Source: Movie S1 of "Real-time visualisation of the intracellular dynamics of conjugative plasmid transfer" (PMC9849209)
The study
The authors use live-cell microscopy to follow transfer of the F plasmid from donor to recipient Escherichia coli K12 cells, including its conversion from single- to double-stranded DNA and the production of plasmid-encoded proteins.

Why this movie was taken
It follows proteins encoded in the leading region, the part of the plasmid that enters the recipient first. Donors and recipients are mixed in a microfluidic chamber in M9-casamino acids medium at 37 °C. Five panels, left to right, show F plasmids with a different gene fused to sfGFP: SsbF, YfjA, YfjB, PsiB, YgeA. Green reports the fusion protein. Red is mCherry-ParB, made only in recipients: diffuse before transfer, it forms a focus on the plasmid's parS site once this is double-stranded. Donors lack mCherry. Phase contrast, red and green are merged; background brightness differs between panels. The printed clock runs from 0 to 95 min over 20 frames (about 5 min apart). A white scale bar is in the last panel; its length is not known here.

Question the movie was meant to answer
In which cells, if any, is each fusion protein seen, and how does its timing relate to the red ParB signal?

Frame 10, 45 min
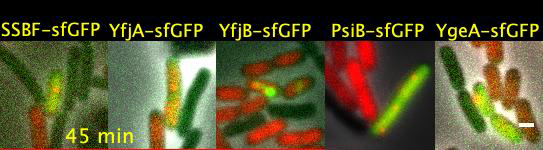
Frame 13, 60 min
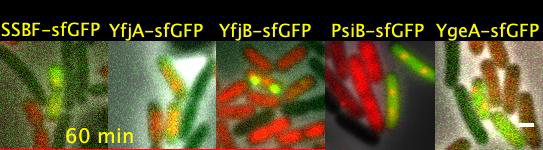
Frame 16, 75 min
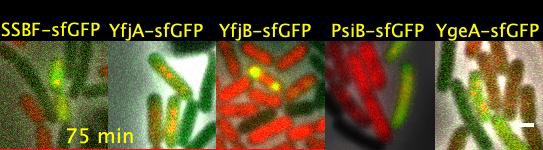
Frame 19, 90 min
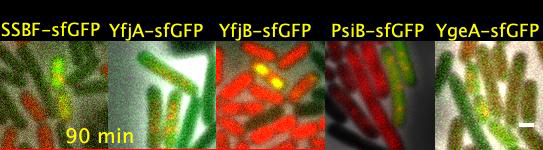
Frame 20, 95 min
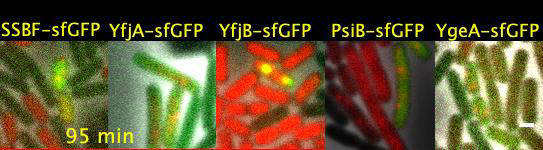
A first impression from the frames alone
YfjB alone condenses into intense mobile bodies that nearly meet and separate again. Seen: YfjB-sfGFP is faint and patchy at 35-40 min, then one intense spot at 45 min. A second spot is present at 50 min, the two nearly join at 55 min, and they are near opposite ends from 60 min. The other four fusions are mostly diffuse. Inference: YfjB may bind DNA, ride on the nucleoid or form condensates. Aggregation caused by the tag is the main alternative. The near-meeting argues against fixed polar deposits.

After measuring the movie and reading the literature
Early plasmid protein gathers in two near-polar bodies
In one of the two plasmid-receiving bacteria that show this protein in the movie, a plasmid-made protein of unknown function gathers in a bright body near each end of the cell; ordinary clumping kept out by the chromosome is the likeliest reason, but this was not tested.

The cause of this pattern is untested. There is no DNA stain, FRAP, aggregate marker or tag control, and one cell. The only mechanism test possible here, distance from ParB foci, came out against my preferred reading.

When F enters a new cell its leading genes are expressed in a burst, and YfjB is one of the products. In this panel 1 of 2 green-positive transconjugants gathers YfjB-sfGFP into intense bodies: a faint patch at 40 min, one bright body with a faint partner at 45 min, two bodies from 50 to 95 min. The sister stays weak throughout. The bright cell is real signal without repeated frames, though 23-59 green pixels are saturated.

The first reader's motion story needs correcting. The bodies already lie about half a cell width from opposite ends at 45-50 min. Separation is 16.7, 11.3 and 21.0 px at 50, 55 and 60 min; at 55 min the left body has moved inward by about 8 px and the pair is unresolved. Approach, fusion and passing are all compatible. YfjB is not strictly alone: SsbF condenses briefly at 70 min, in line with published SsbF foci.

The likeliest account, at about 60%, is self-association with exclusion from the nucleoid. Quickly made aggregating fusions are known to become bipolar, and aggregates diffuse passively in nucleoid-poor ends, so this motion does not refute aggregation. Red foci between the bodies at 60 and 70 min fit this.

Against it, 13 red peaks lay nearer the bodies than chance (3.9 against 5.5 px, p = 0.009, pooled frames). A SopB control shows the measure detects real association, more strongly. Bleed-through could explain the weaker YfjB result, but plasmid binding is now about 25%, and ParB foci themselves can lie near cell ends.

Against an inert aggregate, unsaturated signal moved from right to left between 60 and 65 min (141 to 96; 126 to 165) and evened out by 80 min. Exchange between polar complexes has precedent, but a height change in one body could mimic it.

The paper plots only whole-cell YfjB signal, and I found no comment on bodies in text, supplement or review by keyword. Gene order suggests YfjB corresponds to ParB2 of pED208, an inference. What remains new is one unreported example of a known pattern; neither other movie contains YfjB, so repetition is not testable.

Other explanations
1. DNA- or plasmid-bound YfjB (~25%, raised after). For: the proximity test above; gene order places yfjB like pED208 parB2, between ssb and psiB (no sequence compared). Against: isolated red foci between the bodies at 60 and 70 min; association weaker than the SopB control; possible bleed-through. Needs separate unsaturated channels.
2. Riding on the nucleoid (~5%). Against: dim middle, bodies near the ends. Needs a DNA stain.
3. Replication-linked assembly like SsbF (~5%). For: SsbF foci accompany ParB duplication. Against: SsbF foci disperse; YfjB bodies last 45+ min.
4. Optical or file artefact (~5%). Saturation exaggerates size and overlap and a neighbour could overlap at 55 min, but two separate bodies over 10 frames without repeated frames are not explained.

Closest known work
Nearest: PMC4123723 (opened in passages): tagged E. coli proteins become unipolar when made slowly and bipolar when made fast, by aggregation plus nucleoid occlusion. Same pattern. Left as new: only that a plasmid leading-region fusion does this in one transconjugant.
PMC3636022: aggregates diffuse passively and are confined to nucleoid-poor ends; same placement, different protein.
PMC5966378: reversible DnaK-IpaC complexes exchange between poles, shown by FRAP; resembles the signal shift, which has no FRAP here.
PMC2957392: soluble PdhS-mCherry polar bodies, with moving IbpA foci.
PMC8406263: pED208 ParB2, encoded between ssb and psiB, is translocated to recipients; no localisation in the passages read.
PMC9849209 (source): YfjB timing only; SsbF foci.
PMC11541004: no yfjB passage returned.
All opened by keyword passages, not in full.

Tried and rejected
Unseeded two-Gaussian fits failed in several frames; replaced. ParB overlap judged by yellow colour rejected (red saturation); replaced by a distance test with a SopB control, which went against my first reading and raised the DNA-bound rival from 15% to 25%. At 70 min that test found no usable peak below its saturation cut. Mobility as proof against aggregates rejected. 'Only YfjB' rejected (SsbF). YfjA ratio discarded. Sister maxima up to 244 in a check used a circle that could reach the neighbour's body; re-measured in a check. Shortened cell at 55 min rejected. Repeated frames excluded.

